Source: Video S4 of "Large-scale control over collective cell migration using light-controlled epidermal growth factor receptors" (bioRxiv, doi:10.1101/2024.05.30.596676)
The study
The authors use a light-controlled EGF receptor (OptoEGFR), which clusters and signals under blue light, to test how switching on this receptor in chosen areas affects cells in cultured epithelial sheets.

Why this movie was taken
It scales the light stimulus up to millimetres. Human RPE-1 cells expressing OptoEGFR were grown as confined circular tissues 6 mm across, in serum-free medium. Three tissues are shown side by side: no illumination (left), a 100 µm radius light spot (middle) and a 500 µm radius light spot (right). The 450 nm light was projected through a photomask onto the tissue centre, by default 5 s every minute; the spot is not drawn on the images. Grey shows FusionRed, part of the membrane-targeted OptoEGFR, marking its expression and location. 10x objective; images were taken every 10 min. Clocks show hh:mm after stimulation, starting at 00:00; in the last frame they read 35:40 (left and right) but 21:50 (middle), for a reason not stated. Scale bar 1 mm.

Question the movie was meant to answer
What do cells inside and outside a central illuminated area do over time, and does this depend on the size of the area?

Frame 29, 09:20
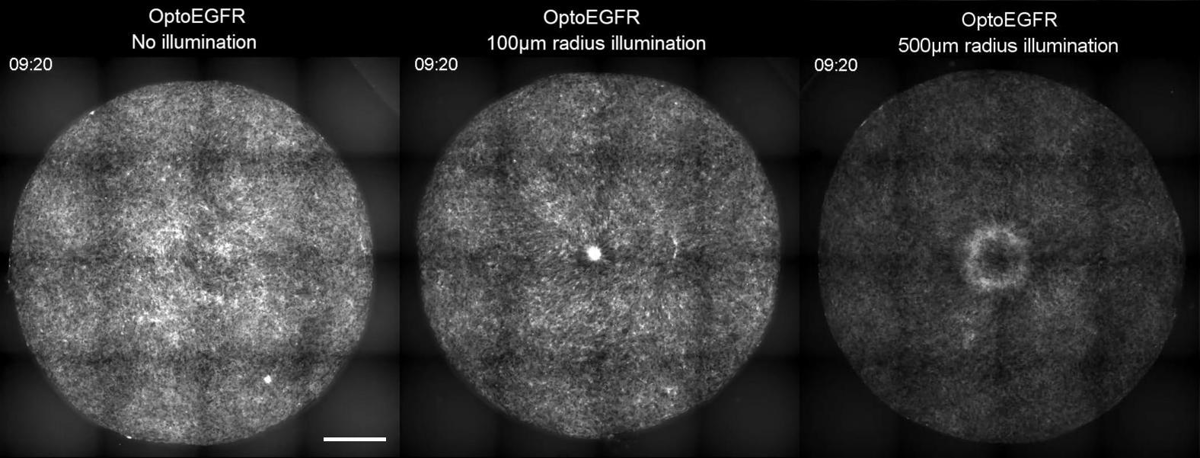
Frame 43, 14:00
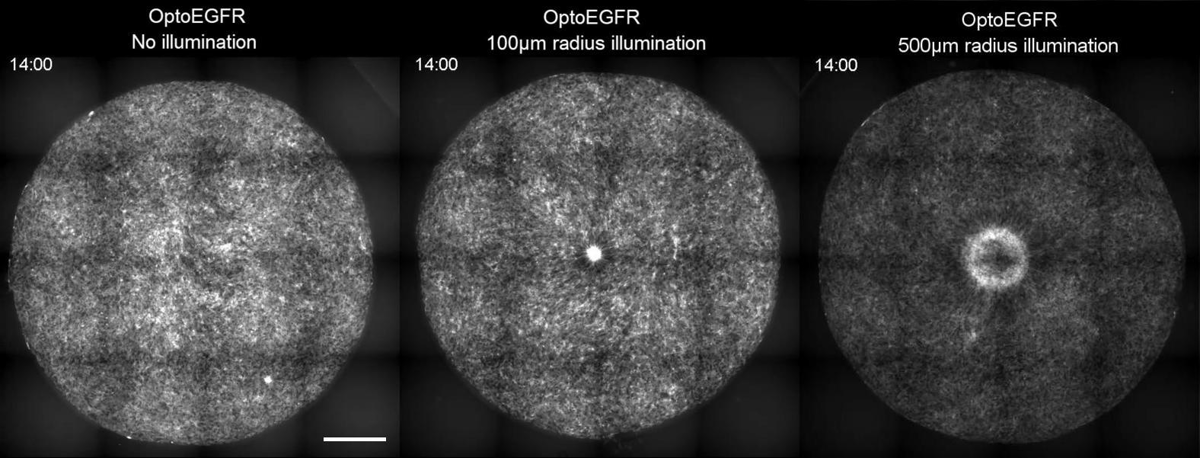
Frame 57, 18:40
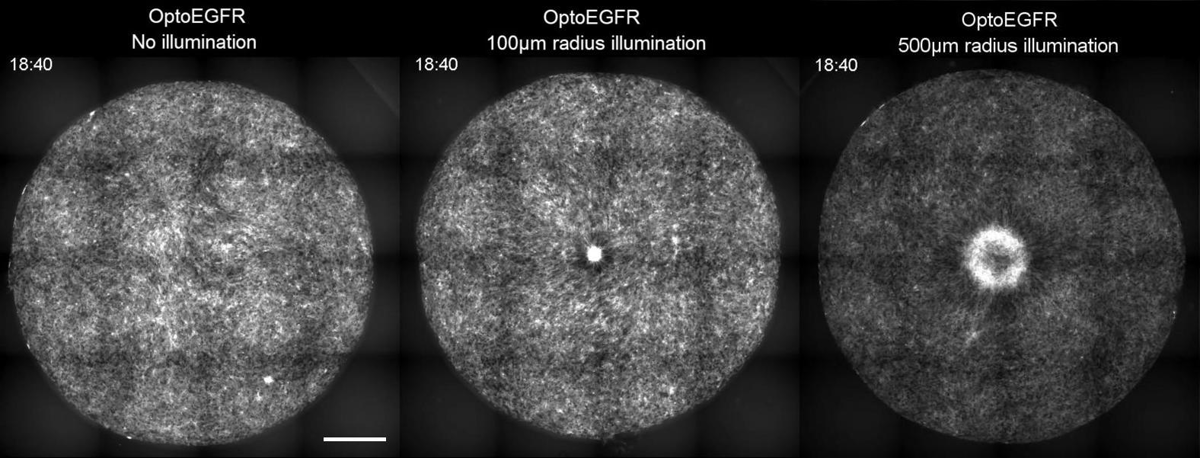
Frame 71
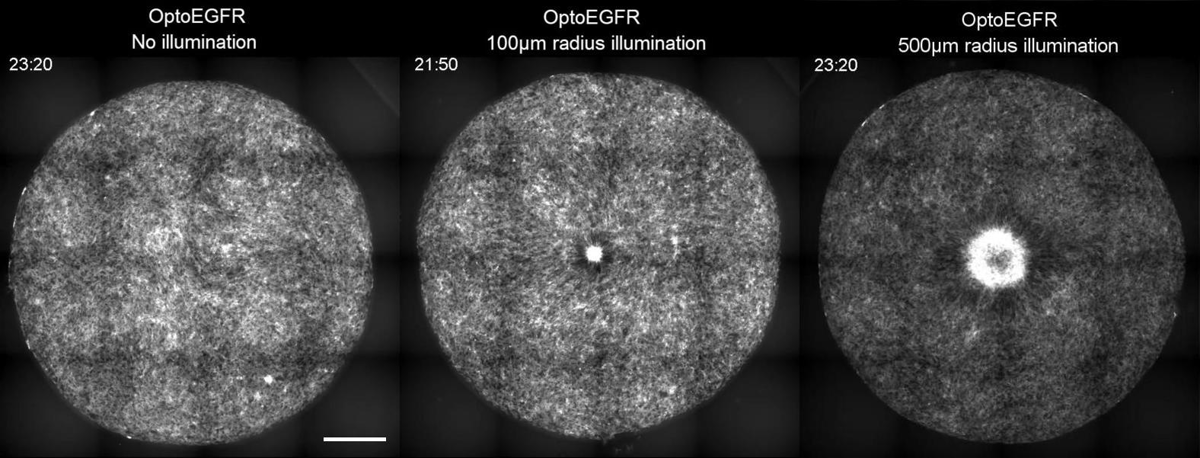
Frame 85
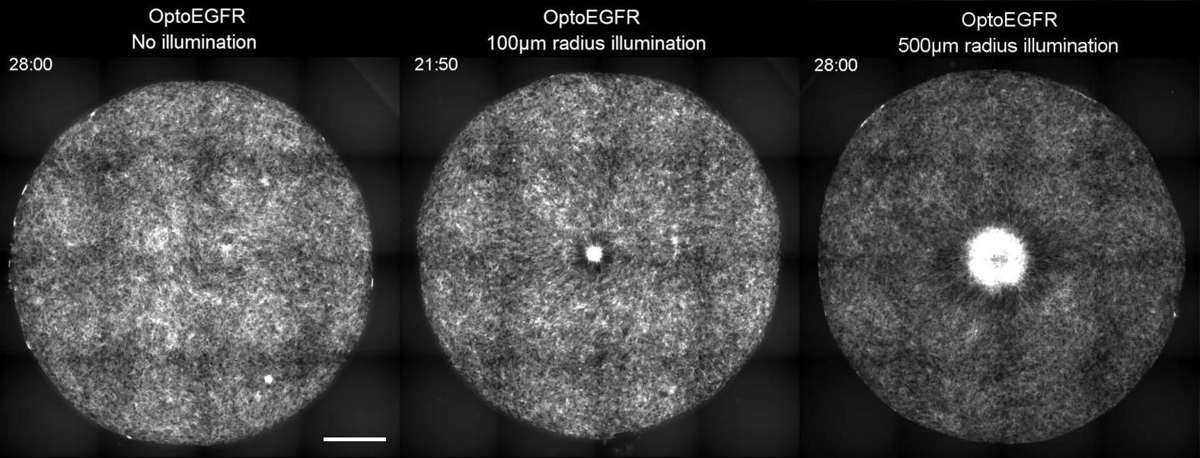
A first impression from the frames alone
Unlit cells reorganise into a long-range radial array that widens over a day. Frames show elongated cells pointing at the ring like spokes, clear by 14:00 and surrounding nearly the whole disc by 28:00, with a darker, thinned belt. The notes put the aligned zone within about 1 mm at first and about 1.3 mm later, many cell lengths from any activated receptor. Inference: traction relayed through cell contacts, thinning that draws in the next cells, or a secreted cue. The slow outward growth over hours looks more like relayed flow or strain than fast diffusion, but this is not decisive.

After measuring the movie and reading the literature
Steady inflow slowly lines up unlit cells
In one tissue with a 1 mm light-activated disc, unlit cells slowly lined up like spokes over a day, strongly out to about half a millimetre beyond the light and weakly further, broadly in step with how long the sheet had been drawn inward and thinned.

What is untested comes first: nothing here shows why the cells turn. There is one large-spot tissue, no cell tracking, no force map, and the one test meant to single out strain failed, because thinning and speed multiplied by time fit equally well.

What is seen is clear near the light. Unlit cells start without radial order and line up like spokes over a day, first next to the boundary (0.21 by 10-14 h, 0.36 by 30-36 h at 0.7-0.8 mm from the centre; 24 of 24 sectors from 18 h). None of 300 placebo centres in the unlit tissue, nor 300 in the middle tissue, equals this at 0.7-1.2 mm. Dimming, centre and tile-seam checks leave it standing. Farther out it is weak: at 1.2-1.4 mm 13 of 300 middle-tissue placebos match its level, though none of 600 matches its rise, and only 19 of 24 sectors at 1.1-1.3 mm are radial. Beyond 1.4 mm it is background. The first reader's 1.3 mm is therefore possible, not secure.

Flow leads. Inward motion is fast within three hours and its zone reaches 1.45-1.55 mm by 8 h, then stays, as in the authors' own width curve. Order keeps growing inside it. Accumulated stretch tracks order (r=0.92) better than current strain rate (0.74) and a fit to 20 h predicts later order (R2 0.88), but all points share one tissue. Against a purely passive reading, the order profile widens slightly while the predicted one does not, and weak radial order appears in the middle tissue without inflow. My brightness belt also deepens and spreads more than the nuclear density in Fig. 2G, so brightness is not density.

I favour inflow slowly aligning the sheet, with crawling into thinned space as the live rival. A secreted cue is disfavoured by the authors' gap and TAPI-1 experiments and myosin pulling by blebbistatin, although in MCF10A both TAPI-1 and a Rho kinase inhibitor roughly halve the motion.

Spokes recur in S1 and S3, 2 of 4 movies opened; S7 is too coarse, S8 unmeasured, and the widening is testable nowhere else.

The paper shows the array (Figs 1C, 2A, 4C, S2H-I), mentions the elongation, measures flow and density, and sketches a pull-or-gap relay; I found no orientation map or lag. Radial order from a convergent velocity profile is known in bacterial colonies. What remains is a modest new case: the lag and slow build-up beside an EGFR-activated region. Tracking single cells with their shape, in several tissues and after weakening contacts, would decide it.

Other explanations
(a) Active crawling of each row into thinned space, orientation set by that polarity: about 25%. For: thinning fits equally well; PI3K dependence; authors leave pull versus gap-filling open. Against: no separate evidence here. (b) Contractile traction by myosin: about 4%. Against: N-blebbistatin keeps convergence and spokes in Fig. 4C, ROCK inhibitor leaves inward motion in MCF10A, though about halved (Fig. S3B, n about 2). (c) Secreted cue: about 3%. Against: no near/far edge difference across a gap, TAPI-1 spares convergence; but TAPI-1 also roughly halves MCF10A speed, and ligand-independent cues are not excluded. (d) Scattered light: about 2%, not measured. (e) Pure imaging artefact: about 1% for 0.7-1.2 mm; chance background is a live rival for 1.2-1.4 mm (13/300) and preferred beyond 1.4 mm.

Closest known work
Nearest opened: PMC8963879 (passages): inward-growing bacterial colonies gain strong radial order set by the velocity profile. Same: convergent flow makes spokes, strain-rate alignment. Differs: bacteria, growth-driven. Left as new: the lag and slow build-up in unlit cells beside an EGFR-activated disc, in one tissue. PMC11459176 (passages): simulated monolayers order by shear-aligning flow; no imposed sink, numerical. PMC8478414 (passages): fibroblasts radially aligned at pattern edges, needing contractility and adhesion, not migration; differs in being near-static and lost on blebbistatin. Abstract only: PMC9474505, light-driven apical constriction displaces adjacent MDCK tissue; PMC10511242, optogenetic force passing between two cells.

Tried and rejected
Dim early frames hiding order: rejected. Tile cross or wrong centre: rejected. Velocity front advancing all day: rejected, flat from 8 h. Spokes beyond 1.4 mm: not supported. Strain over thinning: not separable. S7 inhibitor panels: underpowered. Small-spot array in the main movie: none found at 0.2-0.5 mm at this resolution; late clip frozen. Literature search a check: nothing closer.

